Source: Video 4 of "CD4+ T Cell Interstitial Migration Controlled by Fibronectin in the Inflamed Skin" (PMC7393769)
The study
The authors use imaging in inflamed mouse ear skin and in culture to ask what part fibronectin, an extracellular matrix protein, plays in the movement of effector Th1 cells. Their main tool is pUR4, a peptide derived from a bacterial adhesin that blocks fibronectin matrix assembly; III-11C is the control peptide.

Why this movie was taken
It is a culture test of pUR4 applied to the T cells themselves. Mouse Th1 cells (yellow; the label used here is not stated) were incubated with 500 nM peptide for 30 min, washed, and loaded under 0.5% agar containing the chemokine CXCL10, so that they are confined on fibronectin-coated glass. Left panel: cells pretreated with III-11C. Right panel: cells pretreated with pUR4. The fibronectin is not labelled. Spinning disk confocal, 20x objective, one image every 30 s; the printed clock (h:mm:ss) runs from 0:00:00 to 0:19:12. Scale bars 100 µm.

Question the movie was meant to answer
How do Th1 cells pretreated with pUR4 move on fibronectin under confinement, compared with cells pretreated with the control peptide?

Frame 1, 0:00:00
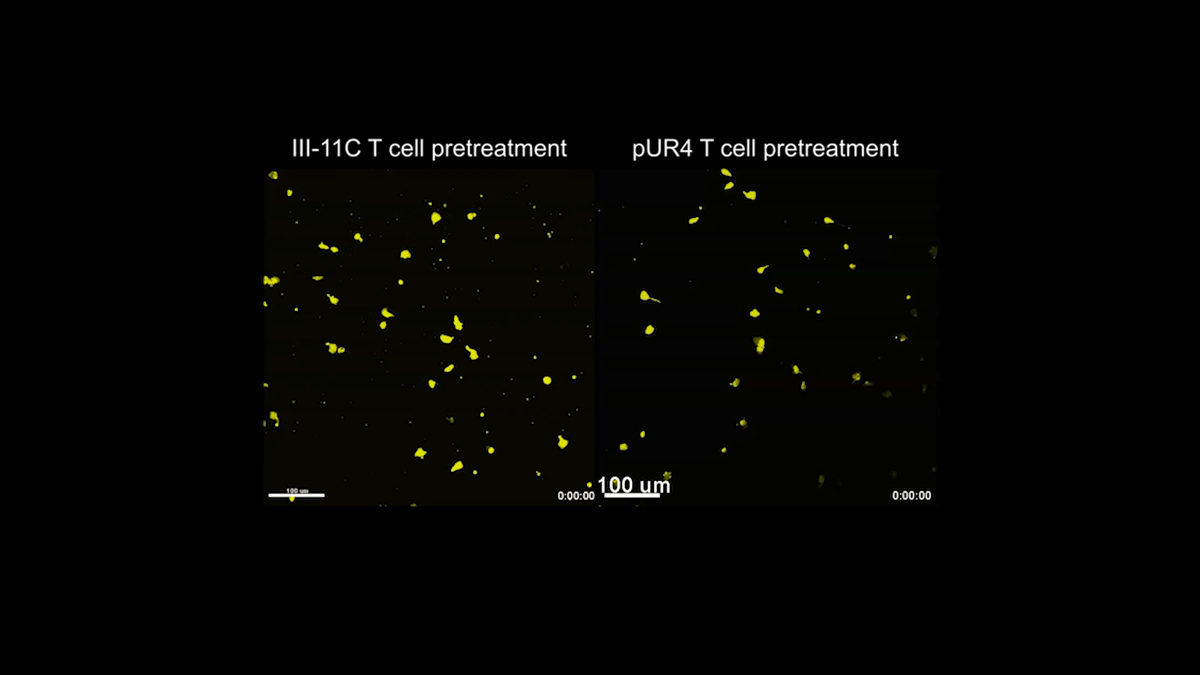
These effector Th1 cells are squeezed between agar and fibronectin-coated glass, with CXCL10 in the gel. From other work, Th1 cells sense CXCL10 through CXCR3, whose Gi signalling drives Rac-dependent actin growth at the front while RhoA and myosin II contract the rear. Integrins such as α4β1, α5β1 and αv forms can couple that actin flow to fibronectin, although confinement also lets T cells gain traction with little adhesion. With chemokine mixed through the agar, I expect mainly chemokinesis, not directed migration.

pUR4 binds fibronectin's N-terminal region and blocks its assembly into fibrils. Here the T cells were exposed and then washed, and the fibronectin was already coated on the glass, so the experiment asks whether the peptide impairs the T cells themselves. If it does not, motility should match the III-11C control.

At the start, many cells in both groups are already polarised, with a broad body and a narrow projection that is probably the uropod; one pUR4-treated cell trails an especially long, thin process, perhaps a rear still stuck to the glass. Others remain compact and round, perhaps resting or poorly confined. pUR4 pretreatment has therefore not abolished polarity, but one frame cannot reveal speed or persistence.

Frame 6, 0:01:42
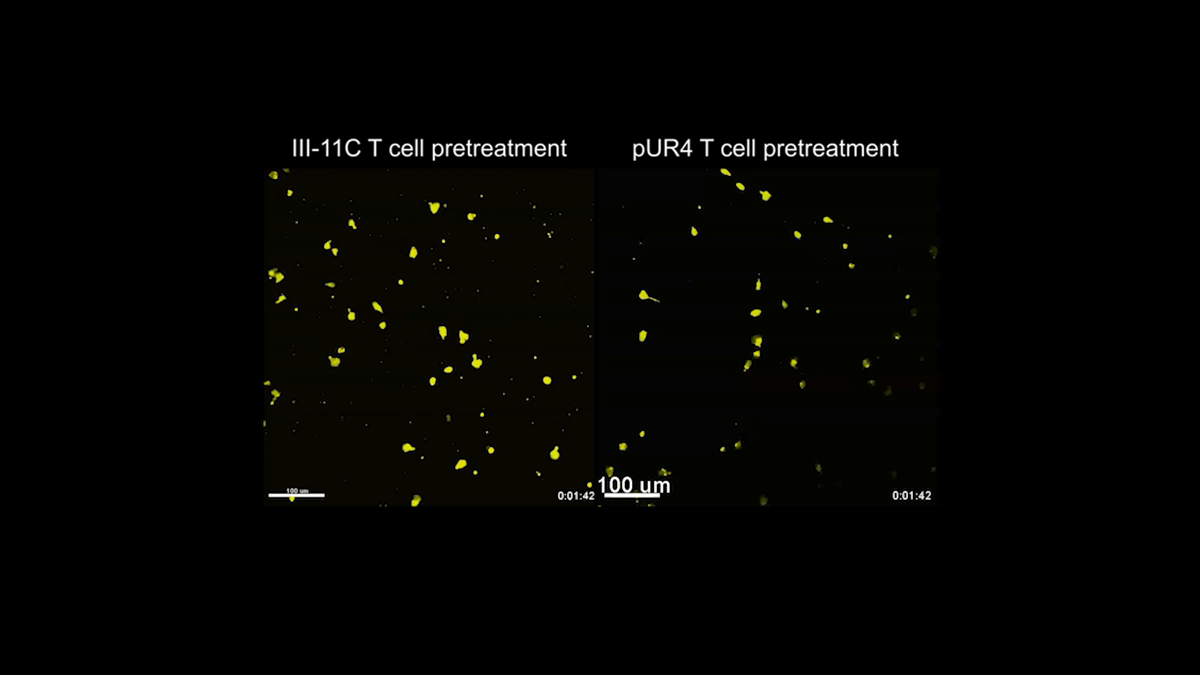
Th1 cells in both groups are now crawling, so pUR4 pretreatment has not disabled the machinery for amoeboid movement. In the control group, one cell left of centre advances roughly 40 µm, body first, with its narrow projection trailing. Several pUR4-treated cells cover a comparable distance, including one in the upper half of the field and one near the bottom that travel in opposite directions. The trailing projections support the earlier reading of uropods, probably pulled forward by myosin II contraction as actin pushes out the front. Headings differ in both groups, as expected for chemokinesis.

Each group also holds cells that hardly move, mostly small and round, probably inactive or poorly confined. The pUR4-treated cell with the long process stays in place with that process still extended, which fits a rear that has failed to detach. Similar cells would be needed to link this to the peptide, and under two minutes is too short to compare average speed or persistence.

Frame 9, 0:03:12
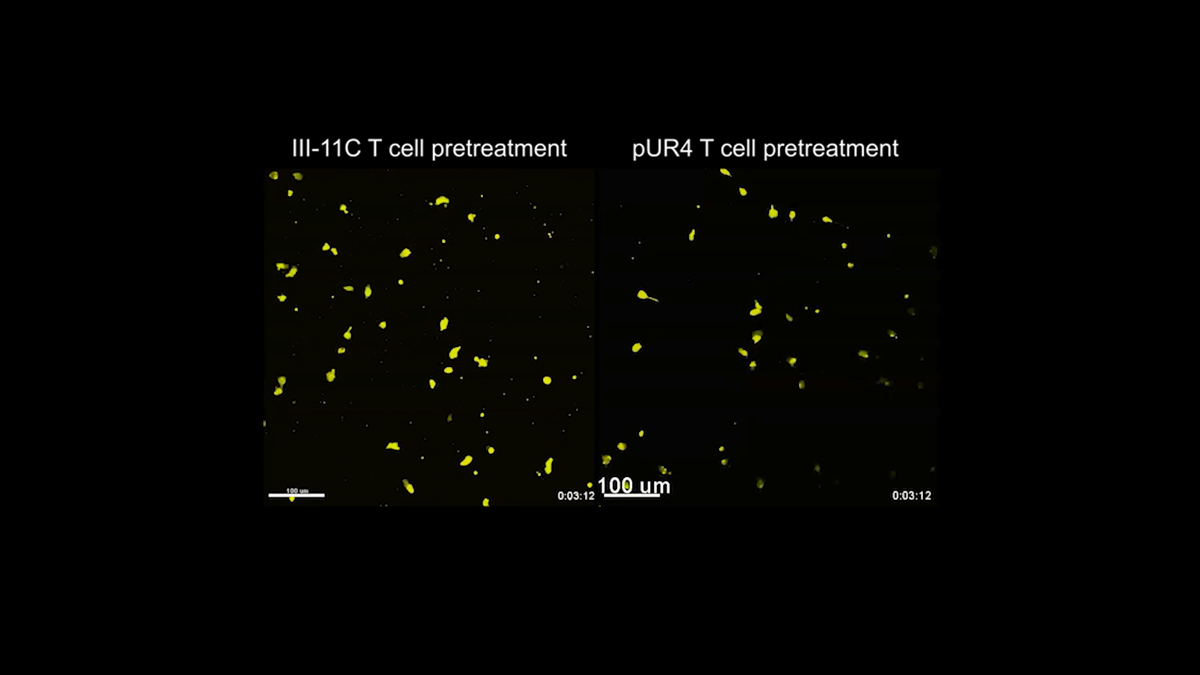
Both groups keep crawling at similar instantaneous speed: the faster control and pUR4-treated cells each cover roughly 30–40 µm in 90 s, so pUR4 has not visibly slowed these movers. In the control group, one cell left of centre splits its front into two lobes while its narrow rear still trails, then keeps one lobe and veers slightly. Probably two Rac-driven actin fronts compete until one wins, which lets a cell steer. A neighbour swings its path from diagonal to nearly straight, its rear following.

Among pUR4-treated cells near the top, two converge from opposite directions, and farther down another runs up against a nearly stationary cell. The cell with the long process remains anchored, and a second stationary pUR4-treated cell near the top shows a fainter thin thread. Two such cells make a rear-release defect more worth watching, but fixed membrane tethers or chance would look the same.

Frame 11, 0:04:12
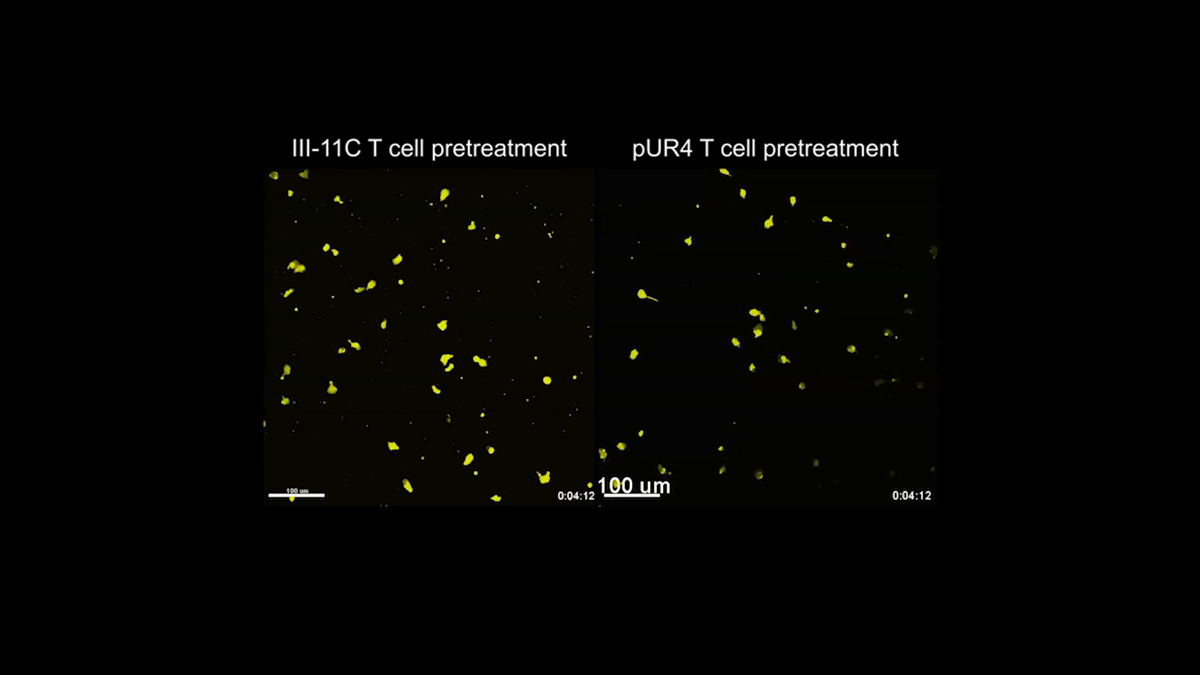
Th1 cells in both groups keep crawling and steering, with the narrow rear following each new heading, so front–rear coupling still works after pUR4. In the control group, one cell left of centre turns from heading down to heading diagonally right while covering about 23 µm in a minute. Its projection swings round behind it, as expected if the uropod is pulled along after the front reorients. Near the left edge, two touching control cells part in opposite directions, the upper one leaving with its projection behind. A pair farther up instead meets and overlaps. Contact therefore does not always hold control cells together.

The two pUR4-treated cells near the top that had converged pass without touching, staying roughly 35 µm apart centre to centre, and move on at about 20–26 µm/min. Their encounter says nothing about adhesion, but it shows treated cells keeping pace with controls.

The long-process pUR4-treated cell remains anchored. The second cell's thread is hard to see, but a bright dot still marks its far end about 40 µm from the body, and neither dot nor body has moved. The thread is therefore probably dim or slightly out of focus, with its tip still held to the glass.

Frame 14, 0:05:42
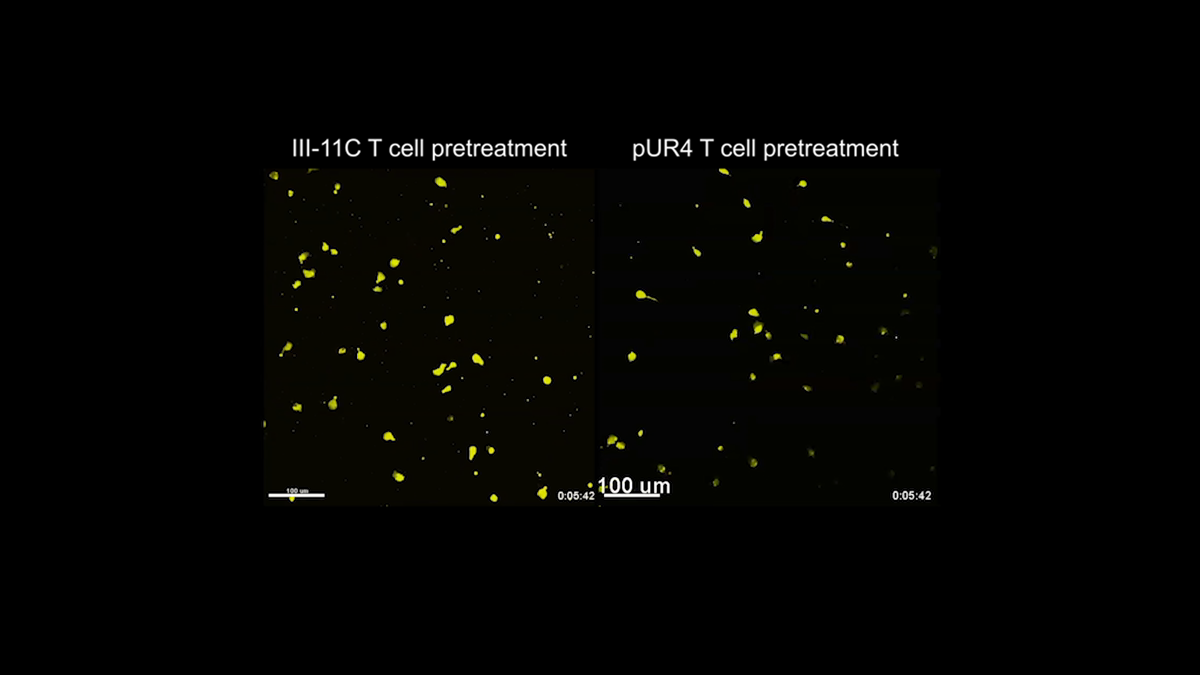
Crawling remains comparable between groups. One control cell near the left edge covers about 45 µm in 90 s on a weaving path, its knobbed rear swinging to the side opposite each turn, while a lower neighbour advances about 25 µm in the opposite direction. Several pUR4-treated cells near the top cover 25–35 µm, most with the narrow rear trailing, so actin-driven advance and rear retraction still seem coupled after the peptide.

In the central pUR4-treated cluster, a small cell slips past a barely moving neighbour and emerges on its far side. In the control group, two touching cells curl around each other, then stretch apart, one drawing slowly away. Such contacts are probably transient collisions that redirect or delay cells without stable adhesion.

The long-process pUR4-treated cell stays anchored, its process still about 20 µm long. The second stationary cell's thread is faintly visible, ending in the same fixed dot. Two anchored cells among many movers still do not establish a peptide effect.

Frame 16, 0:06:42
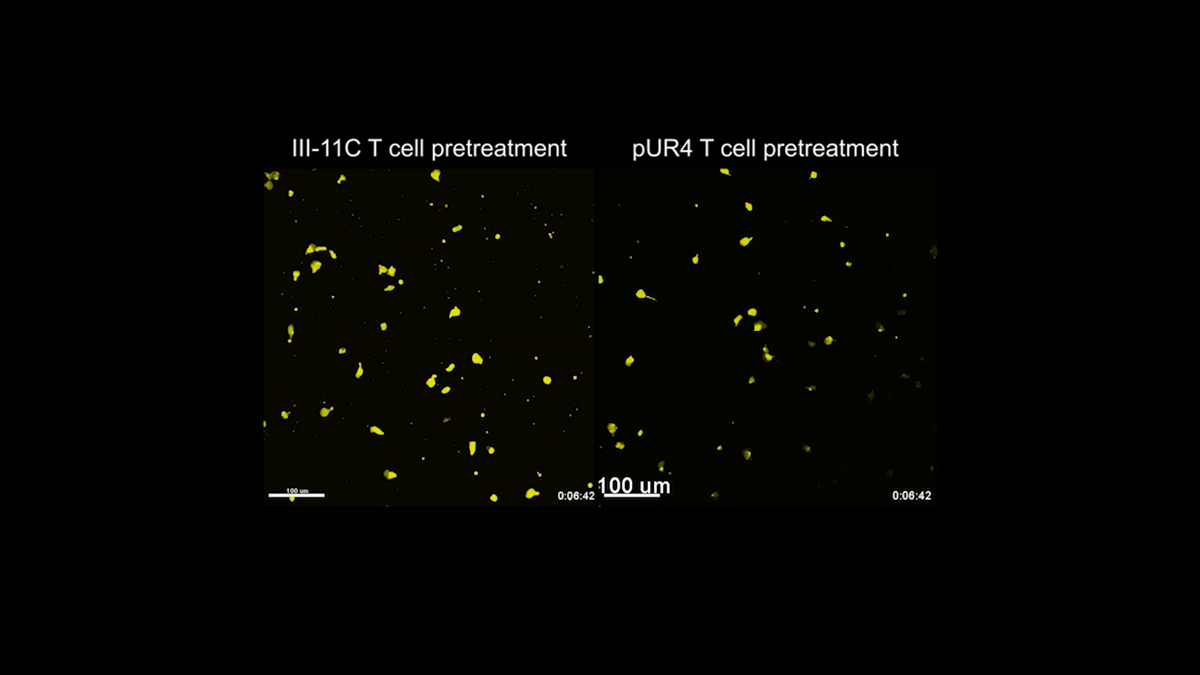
Th1 cells in both groups keep crawling at about 20–30 µm/min in the clear movers, so pUR4-treated cells still match controls while front and rear remain coupled. In the control group, the knob-tailed cell near the left edge straightens its path upward and its rear falls into line. A lower cell veers from downward to diagonal, its knob swinging to the opposite side, as expected if a new actin front sets the heading and contraction draws the uropod after it.

Contacts keep turning over. The two stretched control cells now separate fully, which supports weak, transient adhesion. Farther up, another control cell leaves one neighbour and meets a second approaching it.

Among pUR4-treated cells, a small one beside the central cluster travels down to touch another, while a nearby cell moves upward about 27 µm. Both anchored cells keep their bodies in place and processes extended. Neither body shows any attempt to advance, so the processes could be rears that have not let go or extensions of resting cells; most movers clearly do release their rears. These are picked examples, not population averages.

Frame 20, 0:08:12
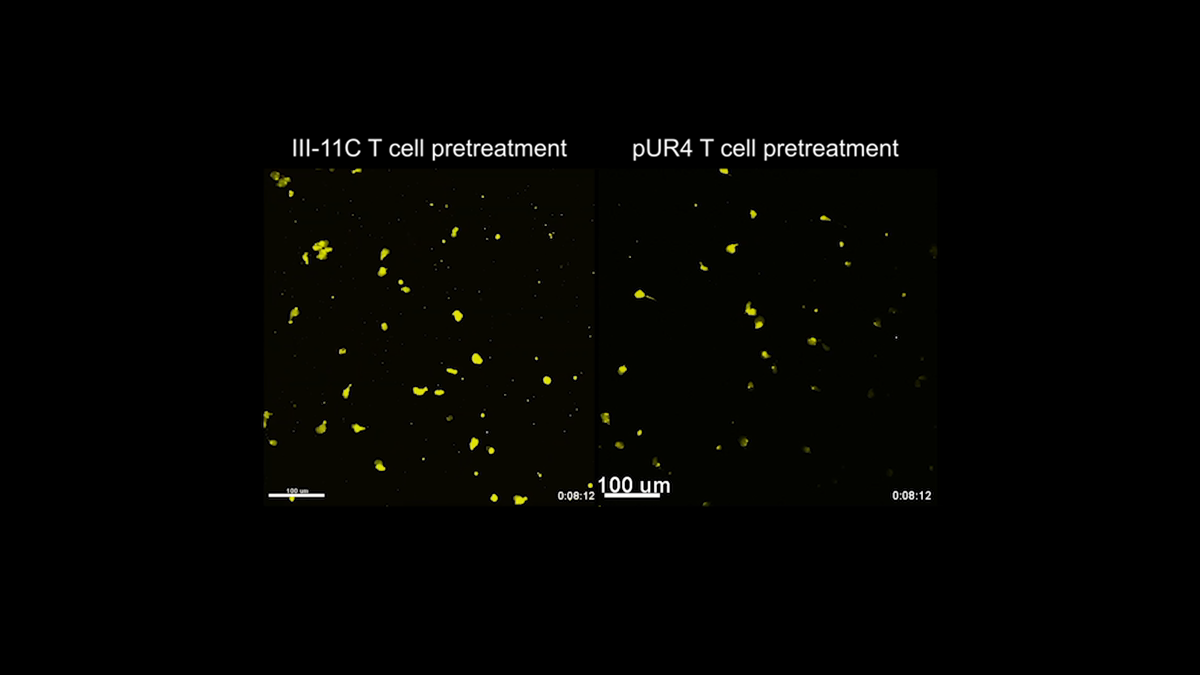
Th1 cells in both groups keep crawling, but this interval shows control cells gathering as well as parting. At upper left, four control cells close into a compact, overlapping cluster while a fifth climbs about 35 µm toward it. Chance convergence could explain this, as could LFA-1–ICAM-1 adhesion, known to cluster activated T cells. Just beside them, a touching control pair slides apart, so contact still does not always hold.

The pUR4-treated cells behave similarly: one travels about 30 µm into the central cluster and presses against a neighbour, while a touching pair below separates.

Front–rear coupling persists: a lower-left control cell turns downward and its knob swings round to trail. Clear control movers cover roughly 28–45 µm in 90 s, against about 16–30 µm for pUR4-treated ones. That gap is new, but it rests on few cells and net displacement, so I would not yet call it slowing. Both anchored pUR4-treated cells stay put with processes extended.

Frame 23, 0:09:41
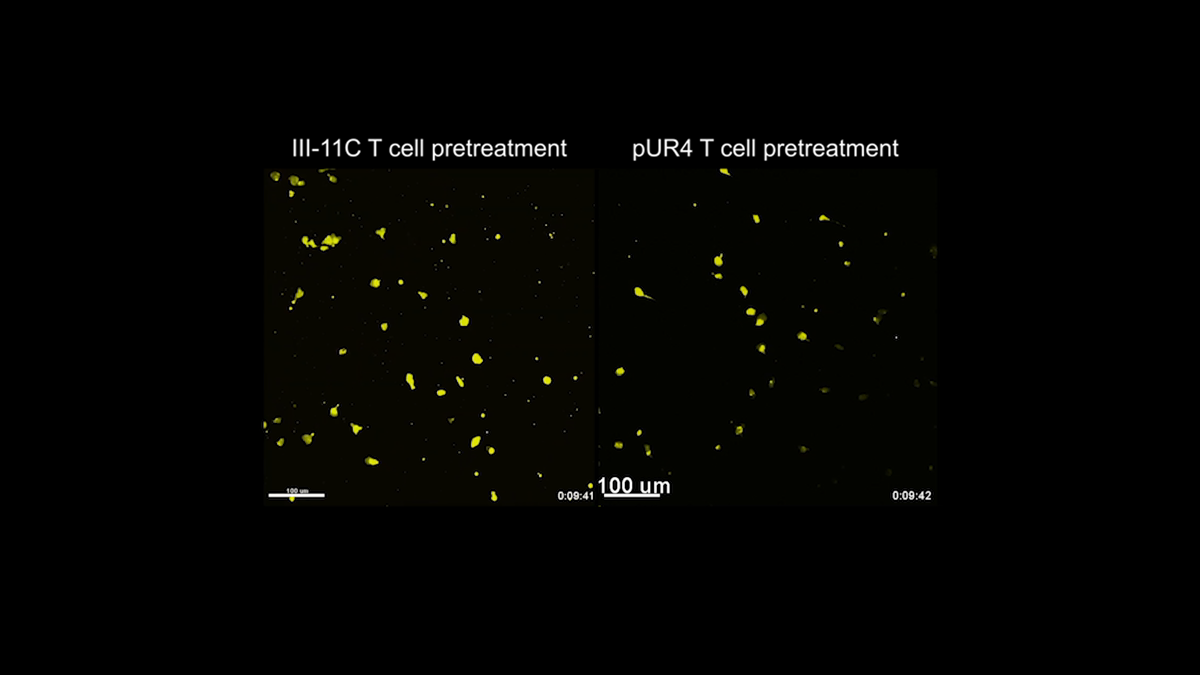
Th1 cells keep crawling in both groups, and the gap seen in the last interval nearly closes: clear control movers cover roughly 25–40 µm in 90 s, clear pUR4-treated movers about 20–32 µm. The earlier hint of slowing was therefore probably sampling, though this is still net displacement in a few cells.

The upper-left control cluster takes in the fifth cell, then loosens into a stretched group with gaps. The pUR4-treated central cluster likewise releases one cell, which travels about 30 µm upward, while two cells farther up converge until they nearly touch. Contacts form and loosen in both groups, which weakens the case for stable LFA-1-mediated clustering.

A control cell near the centre changes heading from leftward to upward, briefly forked before elongating, probably another contest between actin fronts. The knob-tailed control cell near the left edge climbs about 32 µm straight over a small dot already lying on the glass, and leaves it roughly 10 µm to one side. The crawling cell, or its uropod, has therefore probably gripped and dragged a loose particle, a sign that it exerts traction on what it touches. Both anchored pUR4-treated cells remain in place with processes extended.

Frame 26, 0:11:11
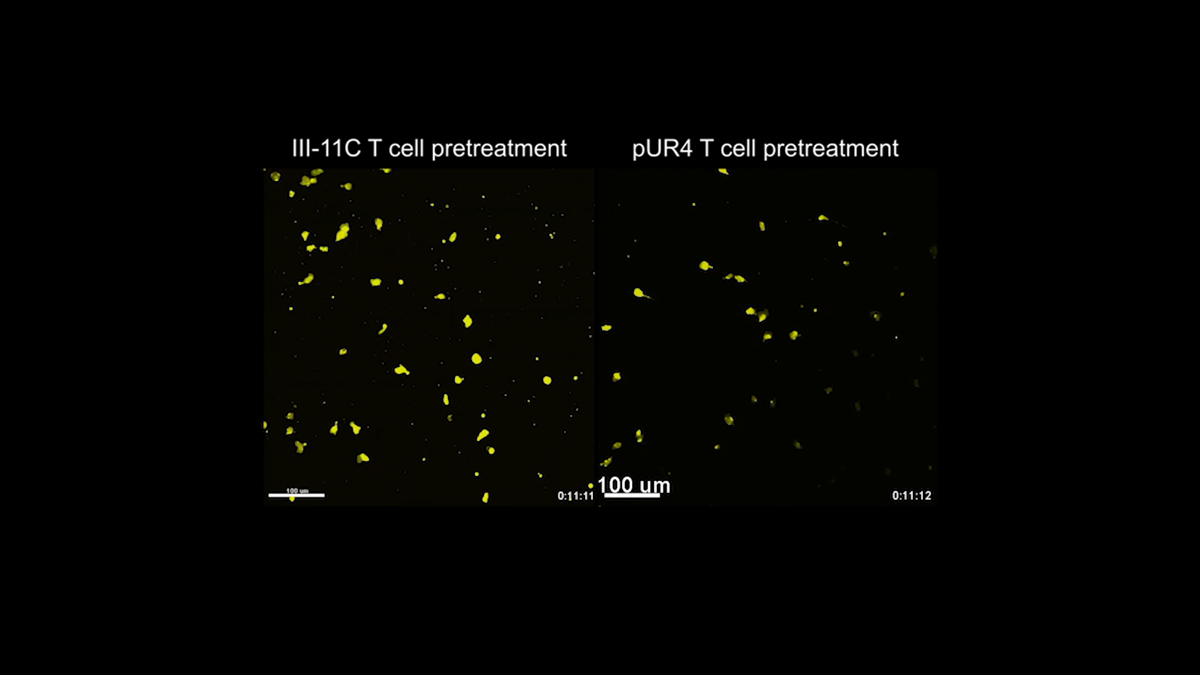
Th1 cells in both groups are steering as they crawl, and front–rear coupling holds through the turns. The knob-tailed control cell bends from upward to diagonally right over about 30 µm, its rear swinging behind the new heading; the particle it shifted stays where it was left. A large pUR4-treated cell above the central cluster turns from downward to leftward over about 25 µm, its narrow rear now trailing to the right.

A compact group from the upper-left control cluster travels up together, leaving three smaller cells behind. The small pUR4-treated cell beside the turning one goes the other way and meets an approaching neighbour.

One large control cell near the centre changes its lobes almost in place, so protrusion alone does not guarantee advance; competing fronts or poor traction could explain this.

Moving cells cover the same ground in both groups, a median of about 21 µm in 90 s in controls and 22 µm after pUR4. Both anchored pUR4-treated bodies stay put, but the long process has begun to shorten, from about 21 to 16 µm, after holding its length for some ten minutes. Its tip draws toward the body, so the far attachment is now letting go.

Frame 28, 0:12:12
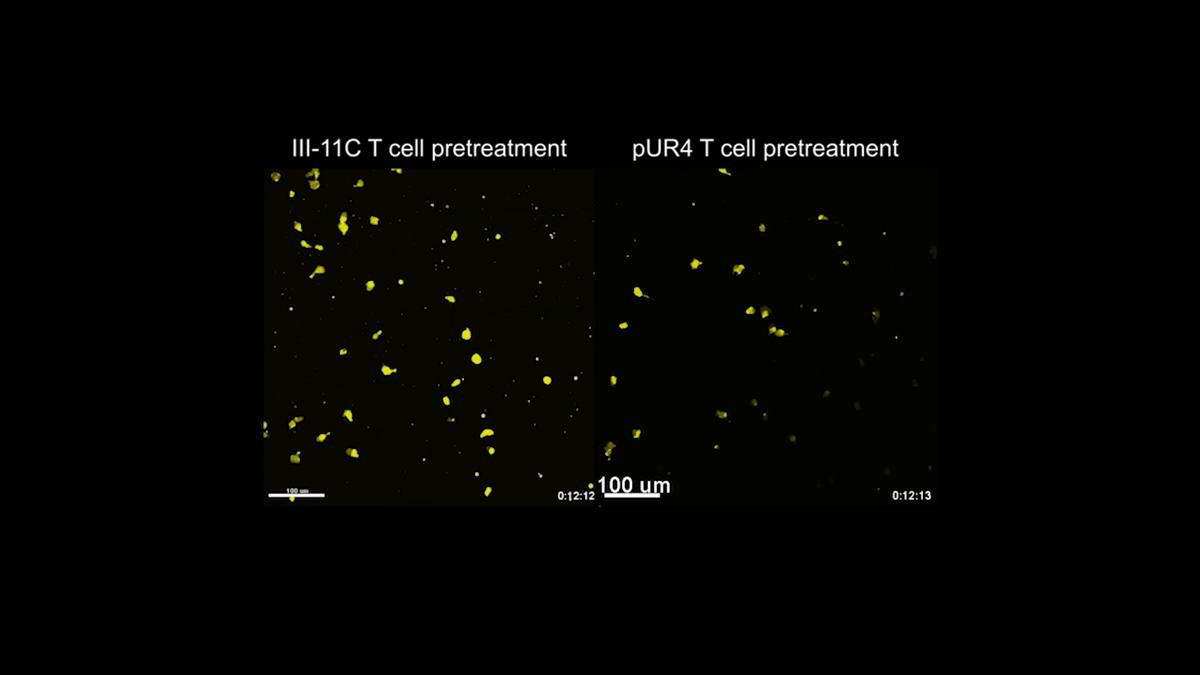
Th1 cells in both groups keep crawling with their narrow rears in tow, and pace is still matched: the moving cells of each group cover a median of about 16 µm in this minute. The fastest of all is a pUR4-treated cell travelling rightward about 33 µm near its field's left edge, so the peptide has not capped top speed.

A large control cell near the centre advances about 24 µm downward, with a short projection now trailing. It had been lobed a minute earlier, so probably one actin front has become dominant. Lower down, a control cell draws away from a small dot it had been touching, a particle that was already on the glass and stays fixed.

Contacts continue: two pUR4-treated cells that had been approaching each other now overlap, and another moves about 25 µm leftward into a neighbour.

The long-process pUR4-treated cell keeps its body still while its process withdraws further, to about 13 µm. A faint dot remains where the tip used to be, perhaps a scrap of membrane left on the glass or debris the process had covered. The second anchored cell stays put, its thread hard to see but its tip still in place.

